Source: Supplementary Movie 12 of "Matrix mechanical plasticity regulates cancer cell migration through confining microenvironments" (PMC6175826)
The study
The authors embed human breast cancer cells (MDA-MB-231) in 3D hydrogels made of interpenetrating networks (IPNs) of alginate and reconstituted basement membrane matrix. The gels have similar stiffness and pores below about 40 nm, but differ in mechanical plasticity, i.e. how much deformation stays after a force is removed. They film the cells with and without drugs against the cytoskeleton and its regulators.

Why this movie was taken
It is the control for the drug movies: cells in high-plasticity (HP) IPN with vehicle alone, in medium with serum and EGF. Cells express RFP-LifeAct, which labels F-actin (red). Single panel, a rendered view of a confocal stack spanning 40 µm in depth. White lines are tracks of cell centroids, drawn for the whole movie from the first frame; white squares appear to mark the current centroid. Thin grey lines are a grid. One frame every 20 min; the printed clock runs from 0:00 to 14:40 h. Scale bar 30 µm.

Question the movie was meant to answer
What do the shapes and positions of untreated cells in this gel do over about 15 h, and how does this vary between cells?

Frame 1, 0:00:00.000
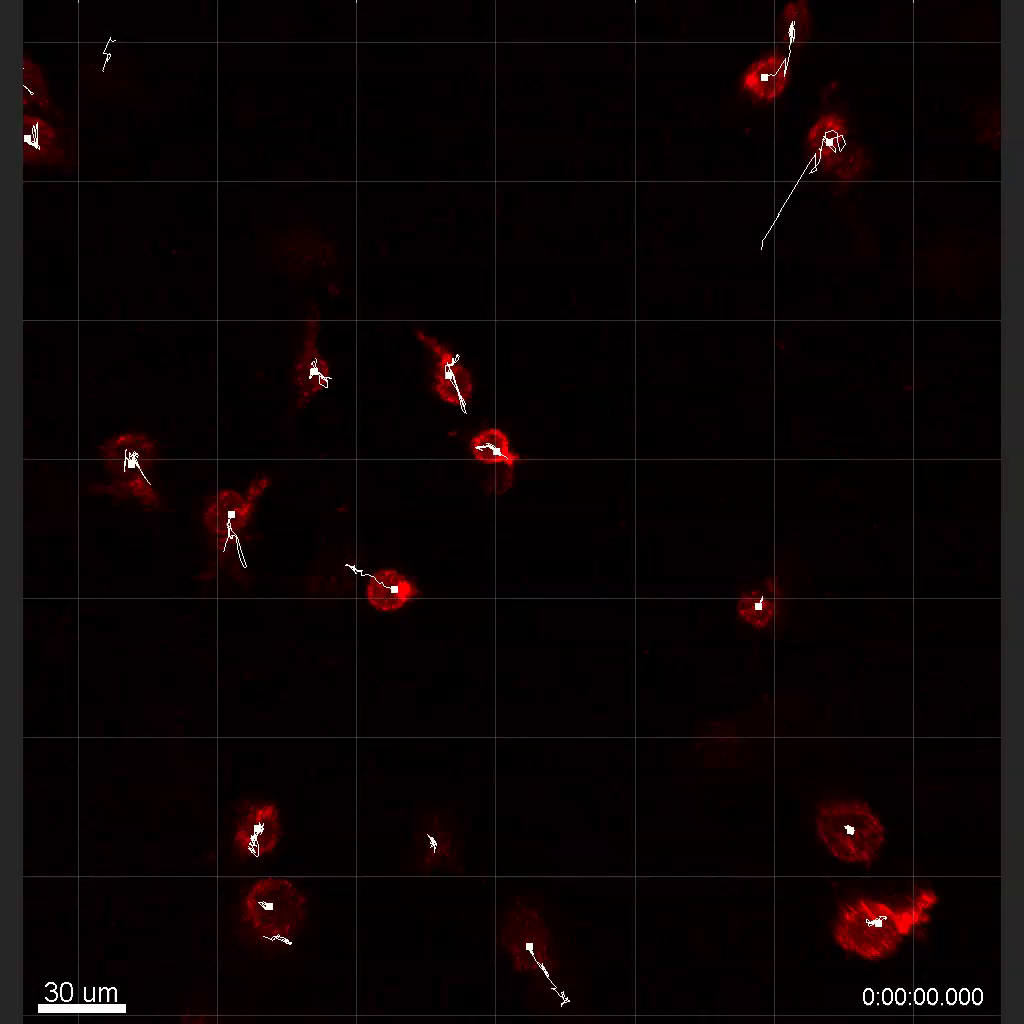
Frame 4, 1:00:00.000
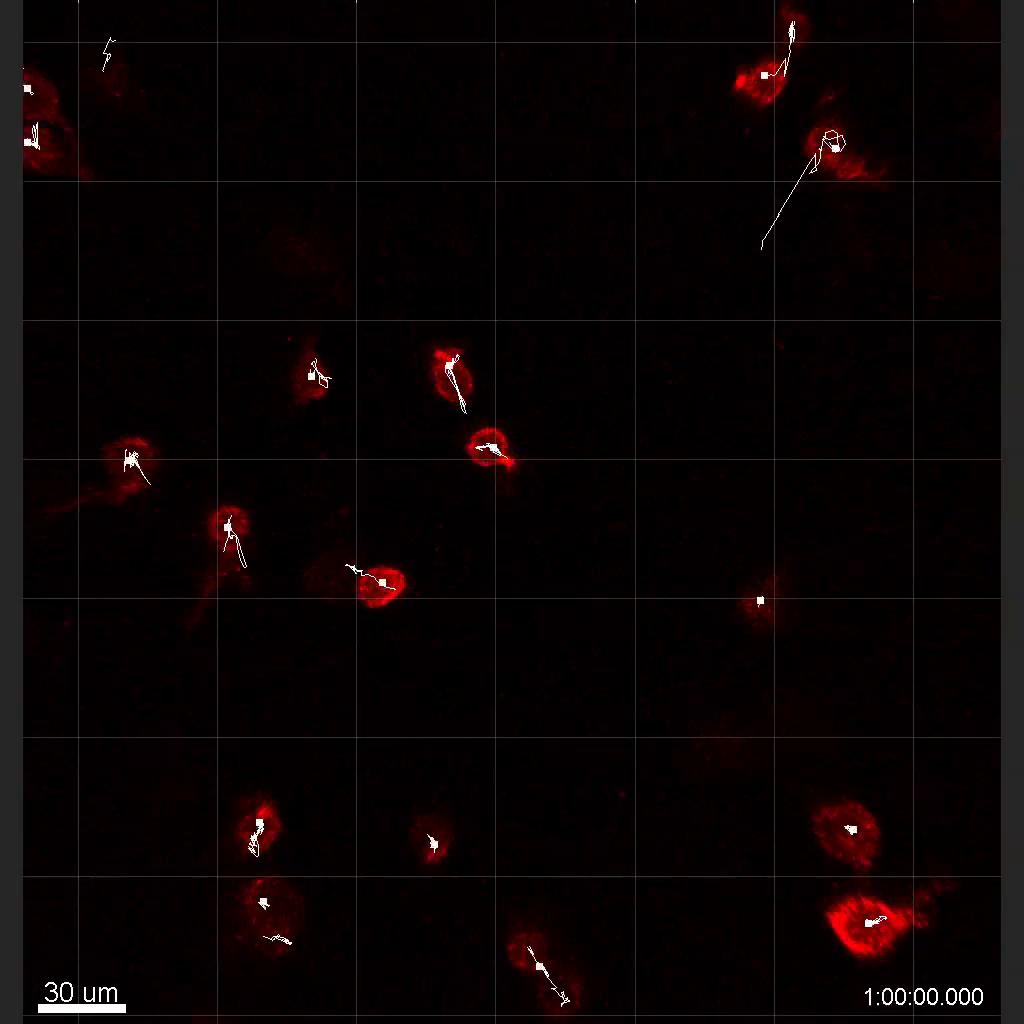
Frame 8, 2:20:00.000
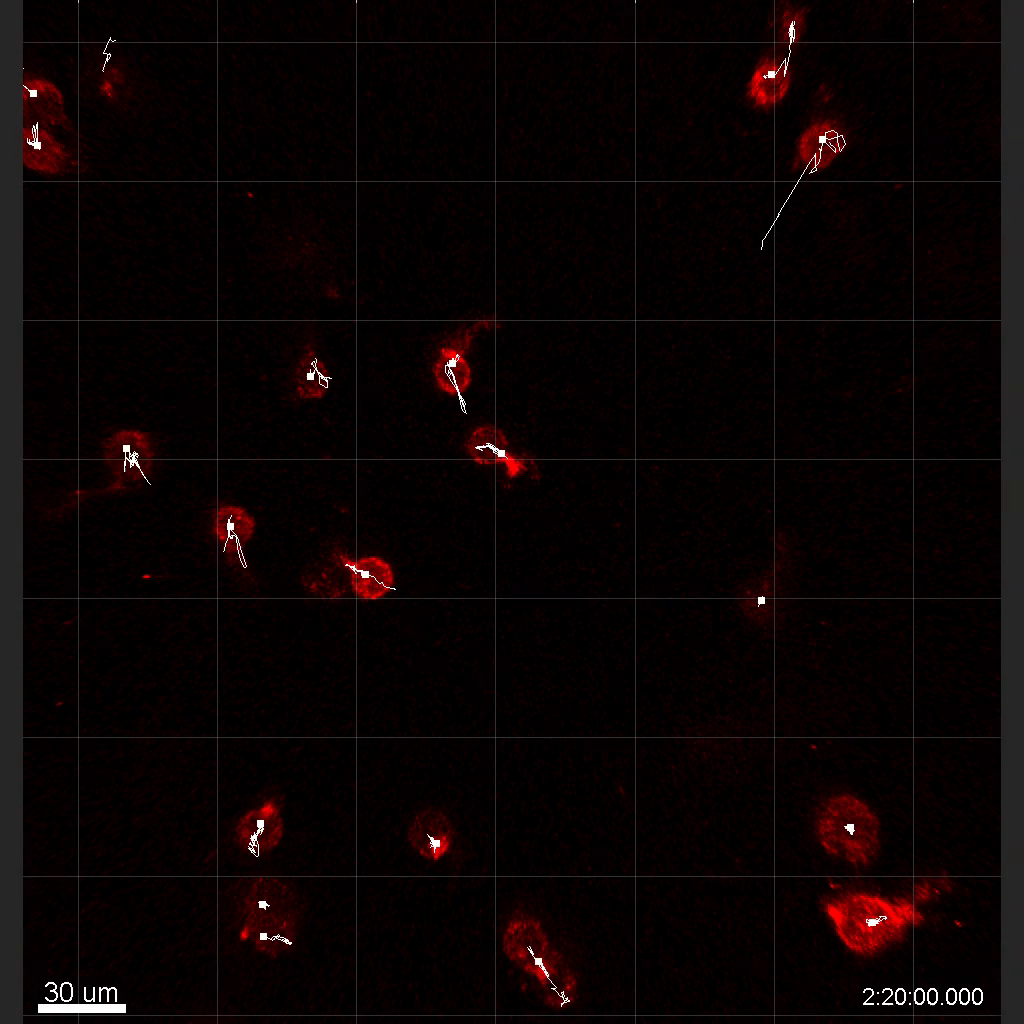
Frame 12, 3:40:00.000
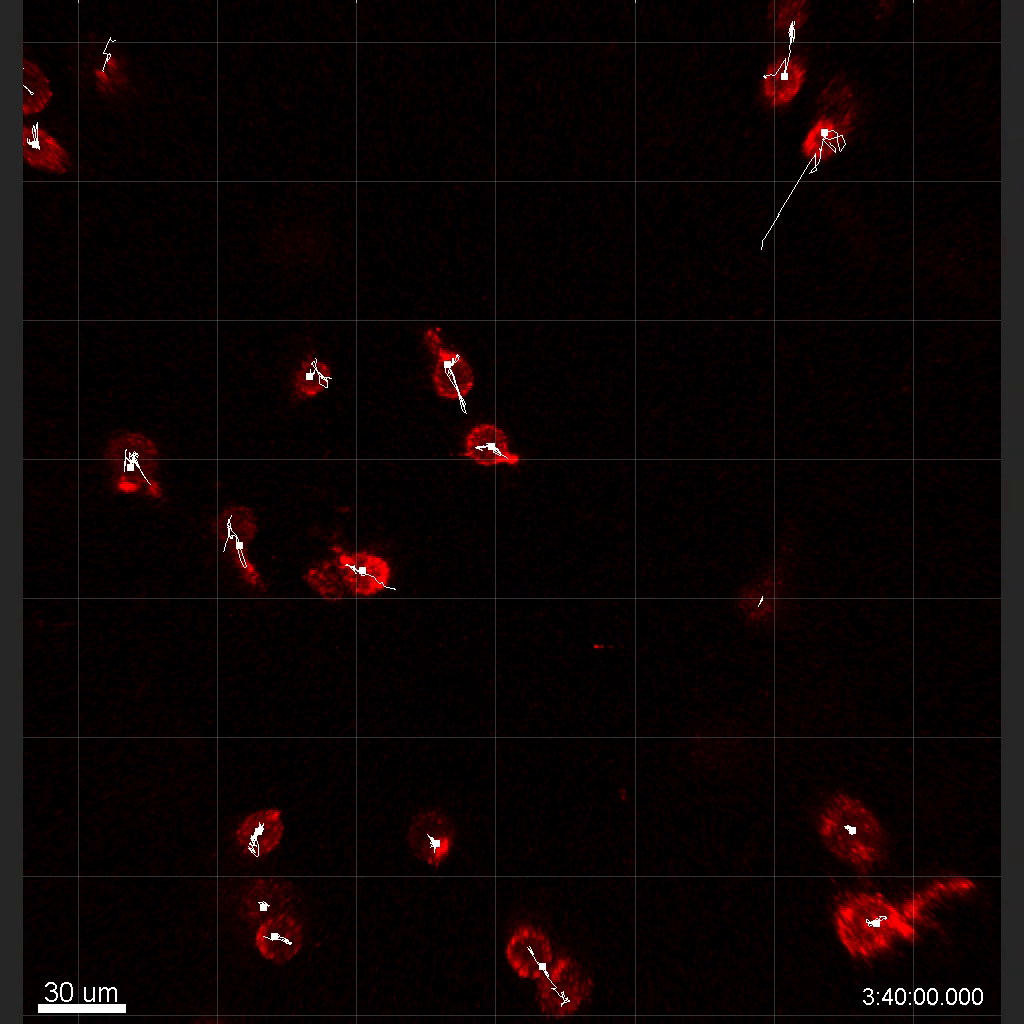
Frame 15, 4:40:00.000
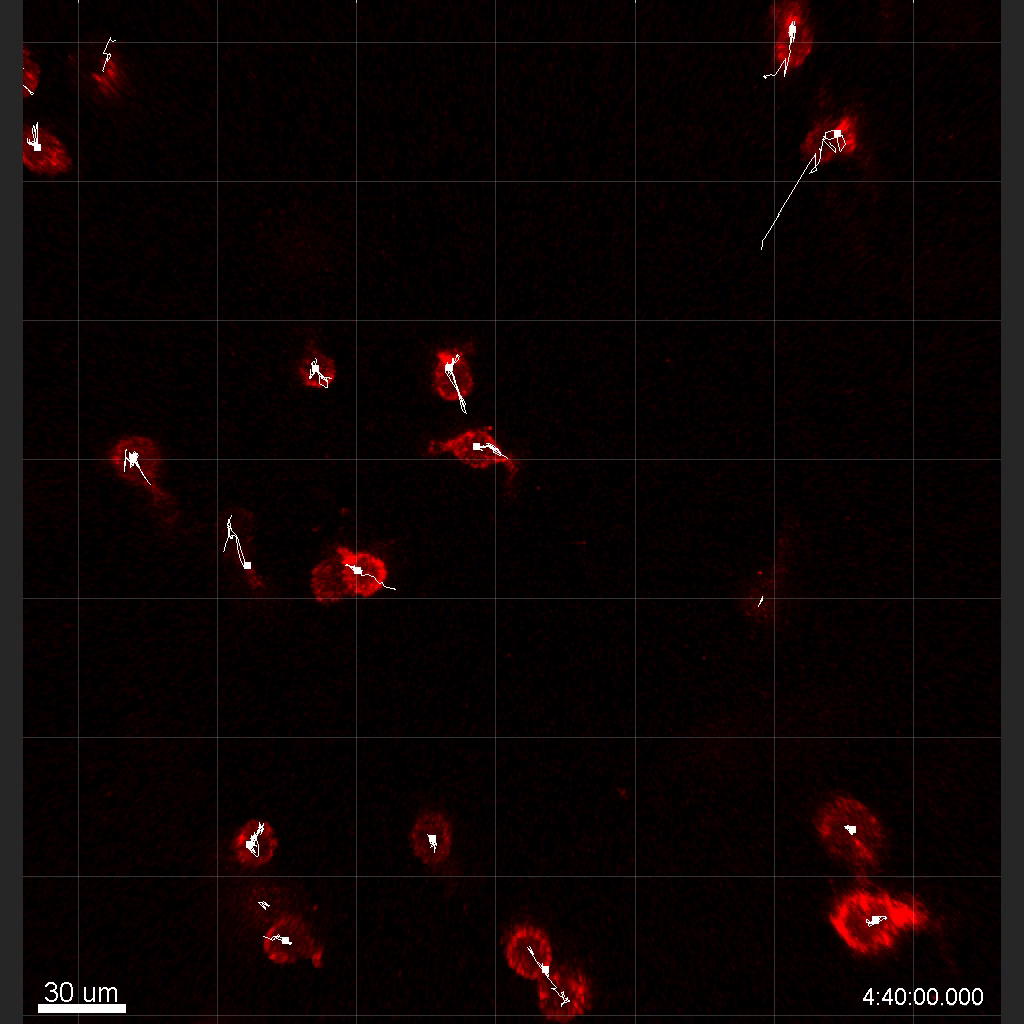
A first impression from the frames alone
Most clear body shifts end against another cell. Seen: the round mover stops when it touches its neighbour (by about 3:40) and stays there; the upper-right upper cell advances about 15 µm and settles where a dimmer body already sits (4:40 onward); the upper bottom cell moves down onto its neighbour (8:20–10:20). Only the long-distance traveller moves into gel with no visible cell. Inference: gel between close neighbours may already be opened, strained or softened by both cells, making the body-translocation step easier there; secreted signals or chance crowding are alternatives. The notes treat each shift separately.

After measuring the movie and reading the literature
Cell shifts toward neighbours look like chance
Three cancer cells in a gel did shift next to or over a close neighbour, but one was already touching it, another may only overlap it at a different depth, and 83 moving markers in two larger films of the same gel showed no detectable preference for going toward neighbours.

First, what cannot be run: no z-stack and no label for the gel, so true contact and the state of the gel between cells are untested.

Most cells in this plastic gel stay put and probe the matrix; a few move their bodies. The reader saw three of four clear shifts end against another cell. Of those three, one fits, one partly, one does not. The round cell moves about 12.5 µm, its outline joins a dim neighbour at about 2:20, it slows and stays. The upper-right cell moves about 15.6 µm onto the place of a dim body at the image edge that later fades; contact and passing at another depth look the same. The bottom cell adjoined its partner for over five hours before shifting, and one marker followed the pair. The traveller does go 43 µm into dark gel.

Is there a preference for neighbours? The three chosen cells do end closer to a body than most random turns of the same length would (ranks 0.13, 0.05, 0.12; milder, 0.38, 0.17, 0.24, with another mask), the traveller does not (0.73). But they were chosen because they looked that way. In two larger fields of the same gel, with and without protease inhibitor, 43 of 83 movers ended at a body against 43.5 expected; mean rank was 0.48. This is the test that flags the three visible cases. Starting 8-30 µm from a body, 0 of 18 ended in contact (1.0 expected), with a slight, non-significant lean (rank 0.43, p=0.15).

A second test used tracking markers: 89 movers, 29 toward the nearest neighbour and 26 away; within 40 µm, 17 toward and 14 away. It has one contrary result: in the control film alone, close neighbours drew 8 toward and 3 away (p=0.035, uncorrected). The inhibitor film and the body test did not repeat it. The marker test also misses two visible cases because dim partners have no marker. All positions are 2D, and the masks keep some of the mover's own edge. A small or contact-range bias therefore remains possible.

The source paper's passages, Figs 2-5 and Supplementary Figs 8 and 9 hold no neighbour analysis. They do show lasting channels, so the mechanism is possible but not seen here. Opened papers describe tumour cells coalescing over days; one finds MDA-MB-231 do not aggregate. Best reading: a few crowded cases picked by eye, with projection and merged tracks.

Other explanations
(a) Gel between close neighbours is opened or softened by both: about 8%. For: lasting channels and dense rims in this gel (Fig. 4g-i; Supplementary Fig. 9f,g); three low ranks in the main movie; Movie 3's p=0.035. Against: 43 of 83 contact ends vs 43.5 expected; Movie 6 null. Beads move only about 1 µm around cells (Fig. 4e,f). No matrix label here: untested. (b) Secreted attractant: about 4%. For: fits PC3 aggregation in PMC4607978. Against: that paper says MDA-MB-231 do not aggregate in its gel; no bias here. (c) Adhesion or pulling after touch: about 6%, most plausible for the bottom pair and for the round cell staying; not tested. (d) Overlap at different depths: part of the best explanation; cannot be excluded for cases 2 and 3 without the z-stack.

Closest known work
Nearest opened: PMC6590889, MDA-MB-231 aggregate and coalesce in Matrigel, faster with fibroblasts; same cell line, but aggregates over longer times, not single body shifts. PMC4366230 (opened): tumour aggregates pulled together by probe cells and contracting cables after >100 h; here single cells within hours and no cable shown. PMC4607978 (opened): non-random chemotactic aggregation of PC3; says MDA-MB-231 do not aggregate there, in line with no bias here. PMC6175826 (source, opened): same cells and gel, channels, no neighbour analysis. Abstract only: PMC8077938 (model: substrate deformation promotes contact between motile cells), PMC10797481 (endothelial force communication), PMC5338862 (melanoma coalescence). Left as new: nothing supported; only an untested contact-range idea.

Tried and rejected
Marker-only test: misses two visible cases, so a body-mask test was added and run on the larger fields. My first statement that all movers start 2-3 µm from a body: withdrawn, the value is set by the mask cut. First marker filter too large for the main movie, replaced. Rac1 mover with cosine 1.00: the body stays and only the marker slides. Latrunculin: no tracks. Low-plasticity movie: 8 movers >8 µm, cosine -0.32, body rank 0.47, 6 contact ends vs 5.7 expected; too few to compare gels.

